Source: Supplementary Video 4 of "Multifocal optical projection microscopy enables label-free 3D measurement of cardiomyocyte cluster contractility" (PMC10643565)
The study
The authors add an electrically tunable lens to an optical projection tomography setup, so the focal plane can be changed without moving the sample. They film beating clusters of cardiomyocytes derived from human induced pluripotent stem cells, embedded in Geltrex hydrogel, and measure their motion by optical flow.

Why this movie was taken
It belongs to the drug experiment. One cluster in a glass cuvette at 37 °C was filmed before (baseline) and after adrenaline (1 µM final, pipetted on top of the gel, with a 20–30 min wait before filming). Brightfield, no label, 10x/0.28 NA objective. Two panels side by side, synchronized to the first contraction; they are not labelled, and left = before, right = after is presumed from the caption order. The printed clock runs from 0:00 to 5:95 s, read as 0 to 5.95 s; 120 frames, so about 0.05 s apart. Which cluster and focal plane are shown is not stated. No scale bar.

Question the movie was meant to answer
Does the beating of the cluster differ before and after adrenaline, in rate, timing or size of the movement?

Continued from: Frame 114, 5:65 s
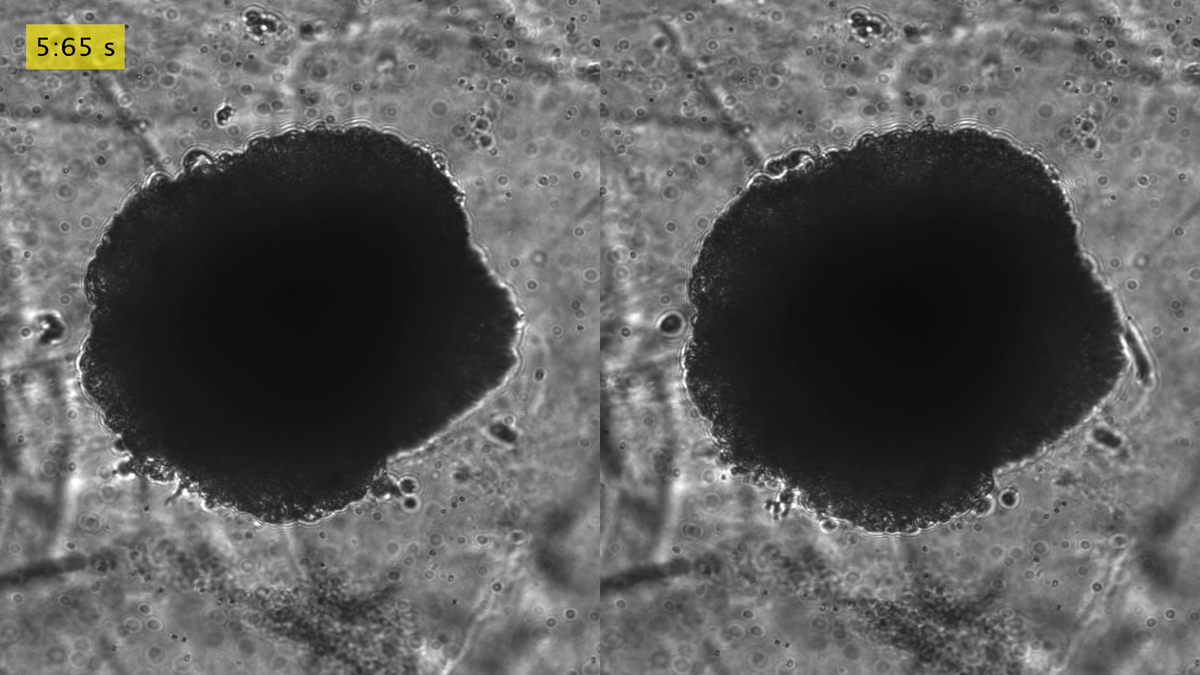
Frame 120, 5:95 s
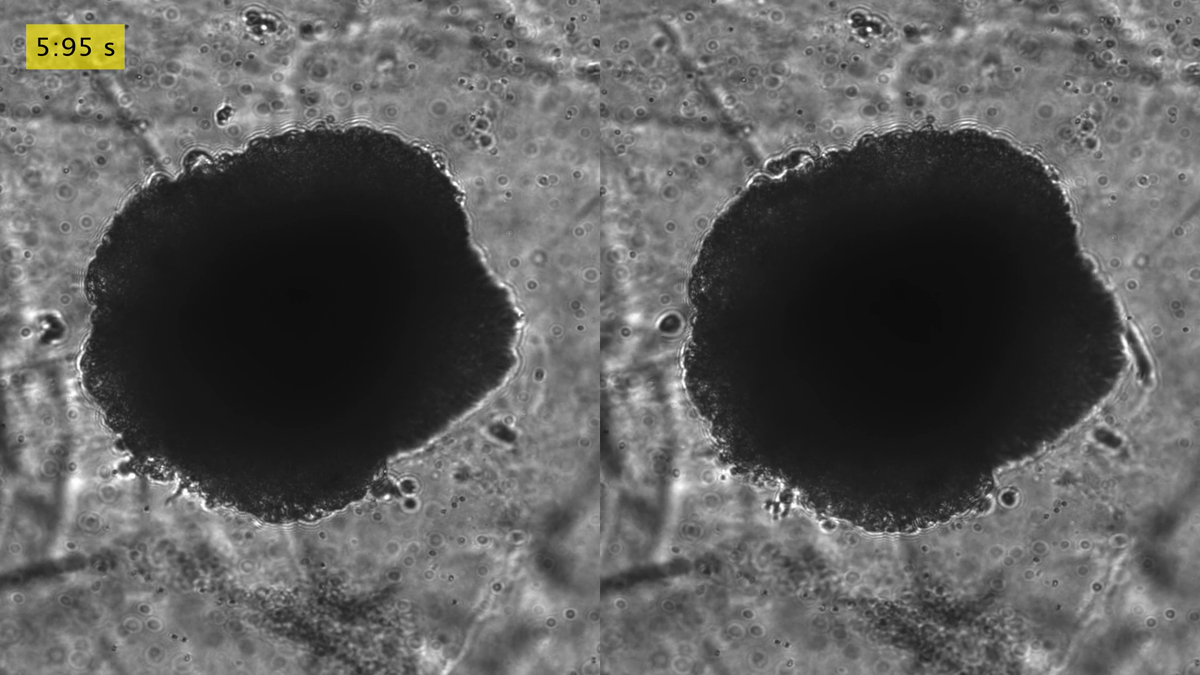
After presumed adrenaline, the cluster contracts once more, starting at about 5.70 s and peaking near 5.80 s, and is still relaxing when the recording ends. At 5.95 s about a third of the inward pull remains at the flank between notch and tip, while the opposite flank is almost back. This is its thirteenth beat, 0.45–0.50 s after the one before, so a rate of about 128 beats per minute has held throughout. The stroke is as large as in earlier beats.

The untreated cluster only finishes recoiling from its ninth beat and then rests, as its interval of about 0.65 s predicts; its next beat would fall after the recording. Nine untreated beats against thirteen treated ones fit cAMP and PKA speeding spontaneous depolarisation, with calcium cleared fast enough for relaxation between beats. Warming or spontaneous drift could contribute, since no vehicle-treated cluster is shown. Stroke size is similar in both, so the movie shows a clear difference in rate and gives no evidence of stronger contraction.

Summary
This ball of stem-cell-derived cardiomyocytes paces itself, probably through action potentials passed along gap junctions, with calcium release driving myosin and calcium removal allowing recoil. Every beat deforms it in the same way. The flank between notch and tip is pulled inward by about 0.8% of the cluster's width, notch and tip approach each other by about 2%, and the opposite flank bulges outward.

The untreated cluster beats nine times, starting near 0.10, 0.75, 1.40, 2.05, 2.75, 3.40, 4.05, 4.70 and 5.35 s, with intervals of about 0.66 s (91 per minute). After presumed adrenaline it beats thirteen times, peaking near 0.15–0.20, 0.65, 1.10, 1.60, 2.05, 2.50, 2.95, 3.45, 3.90, 4.40, 4.85, 5.30 and 5.80 s, with intervals of about 0.47 s (128 per minute). Both rhythms are regular, and both clusters return to their resting outline between beats.

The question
Yes for rate. The treated rate is about 40% higher, and all beats in both recordings are seen. Timing changes a little: each contraction is about 10% shorter at half height after the drug (about 0.20 against 0.22 s where the flank is pulled in, 0.17 against 0.19 s where it bulges), with no overlap between individual beats, although frames are only 0.05 s apart. Size hardly differs: the inward pull is the same and the outward bulge about 10% smaller. So there is no evidence of stronger contraction, but rim movement in one plane is not force.

Adrenaline raises beat rate and shortens the action potential in other stem-cell-derived cardiomyocytes (PMC5894949), as seen here for rate. Panel order is presumed, and one cluster without a vehicle control cannot establish cause. Another cluster from the same study, filmed with no drug mentioned, ran between about 56 and 69 per minute across recordings, so some variation occurs without a stated treatment, though less than here. Warming also speeds such cells (PMC10098744).

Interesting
1. The cluster contracts unevenly in every beat, with and without the drug. Because notch and tip approach each other, this is not just the whole cluster shifting in the gel. Contractile cells or firm attachments may be concentrated in that sector, with softer tissue pushed out on the far side. The deformation is certain, its cause is not. Filming from other angles, calcium imaging and troponin staining would help.

2. The treated cluster gains rate mainly by shortening its rest. The beat interval falls by about 0.19 s, but the movement itself shortens by only a few hundredths of a second, so the still period drops from roughly 0.3 to 0.15 s. Pacemaking probably responds more than calcium removal does. In engineered human heart tissue isoproterenol shortened relaxation without raising force (PMC10352809), a similar pattern. Confidence is moderate for the timing and low for the mechanism. Faster calcium imaging and phospholamban phosphorylation, with propranolol and vehicle controls, would test this.

3. An elongated body lies against the tip in the presumed treated recording and rides with it at each beat, but is not distinct there before. A migrating non-muscle cell could have arrived, or debris or a focus change could explain it. Confidence is low. Time-lapse between recordings, with vimentin and troponin staining, would distinguish these.

